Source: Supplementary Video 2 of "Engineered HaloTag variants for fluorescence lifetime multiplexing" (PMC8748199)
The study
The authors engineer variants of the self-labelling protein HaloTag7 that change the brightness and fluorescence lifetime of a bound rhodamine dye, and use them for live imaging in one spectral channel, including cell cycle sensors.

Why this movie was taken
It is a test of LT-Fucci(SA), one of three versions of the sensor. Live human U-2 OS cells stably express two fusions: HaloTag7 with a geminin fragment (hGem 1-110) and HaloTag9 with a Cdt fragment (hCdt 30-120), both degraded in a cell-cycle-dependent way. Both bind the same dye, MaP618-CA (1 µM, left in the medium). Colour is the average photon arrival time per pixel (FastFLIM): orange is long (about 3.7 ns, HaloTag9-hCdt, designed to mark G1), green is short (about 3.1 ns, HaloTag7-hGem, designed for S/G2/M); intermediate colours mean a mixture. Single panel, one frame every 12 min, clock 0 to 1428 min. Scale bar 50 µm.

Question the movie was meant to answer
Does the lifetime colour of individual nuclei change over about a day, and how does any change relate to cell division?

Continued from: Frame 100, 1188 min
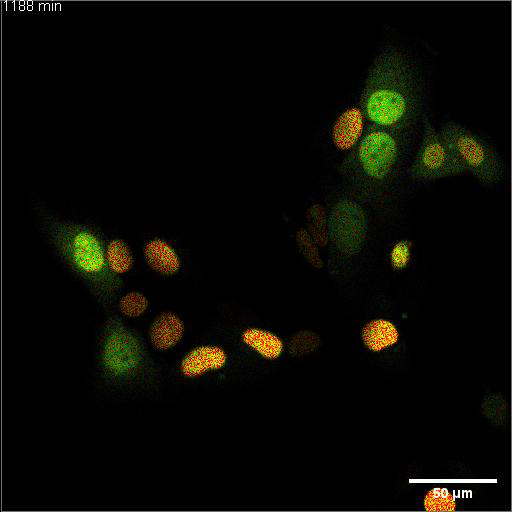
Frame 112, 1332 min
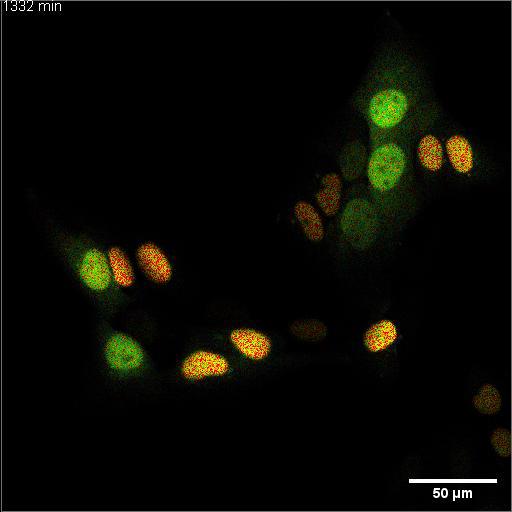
Several hCdt-rich cells lose that reporter while new daughters gain it. In the upper colony, the hCdt-rich nucleus beside the two hGem-dominated ones dims throughout and becomes faint and hGem-like by 1284 to 1332 min without dividing, probably through SCF-Skp2 destruction at S-phase entry. In the left colony, the larger round hCdt-rich nucleus fades steadily to near invisibility while its neighbours stay bright, which favours hCdt loss, though hGem has yet to appear.

The shrunken smaller nucleus beside it loses its confinement: by 1224 min its long-lifetime signal has spread through the surrounding cell body, and it fades over the next half hour. Neighbours stay sharp, so nuclear rupture in a dying cell is likelier than a focus change; without hGem or daughters it is not mitosis.

The lower colony's mitotic cell has become two daughters by 1200 min, which turn from mixed to hCdt-rich and brighten. The right-edge daughters lose their cytoplasmic hGem by 1212 min and brighten with hCdt; the leftmost pair brightens more weakly. The undivided hGem-dominated cell at the top of the left colony begins to lengthen in lifetime near the end. The dead cell's remnant disappears after 1212 min, probably by detaching.

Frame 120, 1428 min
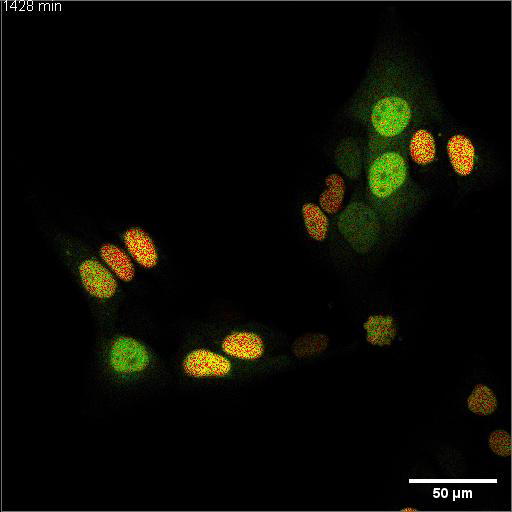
The bright hCdt-rich cell on its own between the left and lower colonies probably dies. Its nucleus is compact at 1392 min, breaks up by 1404 min and is a cluster of granular blebs by 1416 min, then a dimmer lobed body of mixed lifetime by 1428 min. It never passes through an hGem-filled sphere or leaves daughters, so apoptosis is likelier than mitosis, and its shortened lifetime should not be read as S-phase entry.

The undivided hGem-dominated cell at the top of the left colony lengthens in lifetime to a mixture, its nucleus intact and about as bright as before, while its short-lifetime cytoplasm fades. hGem is therefore probably falling while hCdt returns. Premature APC/C-Cdh1 activity in G2, which is part of terminal exit from G2 after DNA damage in other work (PMC5418196), is one guess; this would be a reset without division.

Both younger sisters beside it, the right-edge daughters and, more weakly, the leftmost pair brighten while staying hCdt-rich, as expected in G1, and so does the lower colony's new pair. The lobulated cell's daughters drift slightly back toward a mixture. The upper colony's two bright hGem-dominated cells hold their balance, still undivided as the movie ends.

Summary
Each U-2 OS cell sets its reporter balance through cell-cycle ubiquitin ligases known from other work: SCF-Skp2 removes HaloTag9-hCdt in S/G2, and APC/C-Cdh1 removes HaloTag7-hGem from late mitosis through G1 (PMC10958192). Cells began unsynchronised. Several nuclei switched from long or mixed lifetime to short lifetime over hours without dividing: the lobulated cell and four others by about 228–432 min, three bright mixed nuclei in turn at about 516, 864 and 960 min, and two more at about 1104 and 1300 min. Six hGem-dominated cells then divided, one in each of the left and upper colonies twice over and two in the lower colony. Their hGem spread through the cell at about 612, 660, 840, 1068, 1140 and 1164 min, and daughters appeared at 660, 696, 888, 1140, 1164 and 1200 min. The 612 min division is the faintest and its daughters are barely detectable. The other daughters dimmed, lengthened in lifetime and then brightened with hCdt. By 1428 min the lobulated cell's pair drifts back toward a mixture with faint short-lifetime cytoplasm, perhaps approaching G1/S about 12 hours after division. Three cells probably died, after 900, around 1176–1224 and around 1404 min.

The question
Yes, the lifetime of individual nuclei changes, in two distinct ways. Undivided cells shift gradually toward hGem, whereas division is followed by a quick return toward hCdt, often within 12–40 minutes of daughters appearing. The link is clear: all six dividing cells began hGem-dominated, and the five with readable daughters ended hCdt-rich. The best evidence is 648–780, 828–960, 1056–1152 and 1128–1212 min; the right-edge cell shows the whole path, from mixed at 336 to divided by 1164 min. The movie answers the question clearly for this relationship, but only partly for phase: no DNA or replication marker identifies S phase, no cell completes division to division, and ligase activity is inferred.

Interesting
First, the undivided hGem-dominated cell at the top of the left colony becomes mixed by 1428 min with its nucleus intact and equally bright while cytoplasmic hGem falls. This could be G2 exit through early APC/C-Cdh1 activation, possibly leading to polyploidy. Confidence is low to moderate. Longer tracking with PCNA, p21 and DNA content would test it.

Second, the time from hGem dominance to mitosis varies, from about 6 hours in the lobulated cell to 10–12 in two others, while sisters reset similarly. Inherited regulators or replication stress might set this. The timing is fairly sure, the cause a guess. PCNA imaging and many more lineages would test it.

Third, loss of nuclear confinement of hCdt accompanies death. One cell is diffuse from the start and collapses after 900 min; another nucleus shrinks from 18 to 13 µm by 1176 min, then spills hCdt into its cell by 1224 min. In the companion LT-Fucci(CA) movie a nucleus also leaks long-lifetime reporter and the cell collapses hours later. Leak and collapse are clear, the cause uncertain. Lamin, import and caspase markers, and unilluminated controls for phototoxicity, would help.

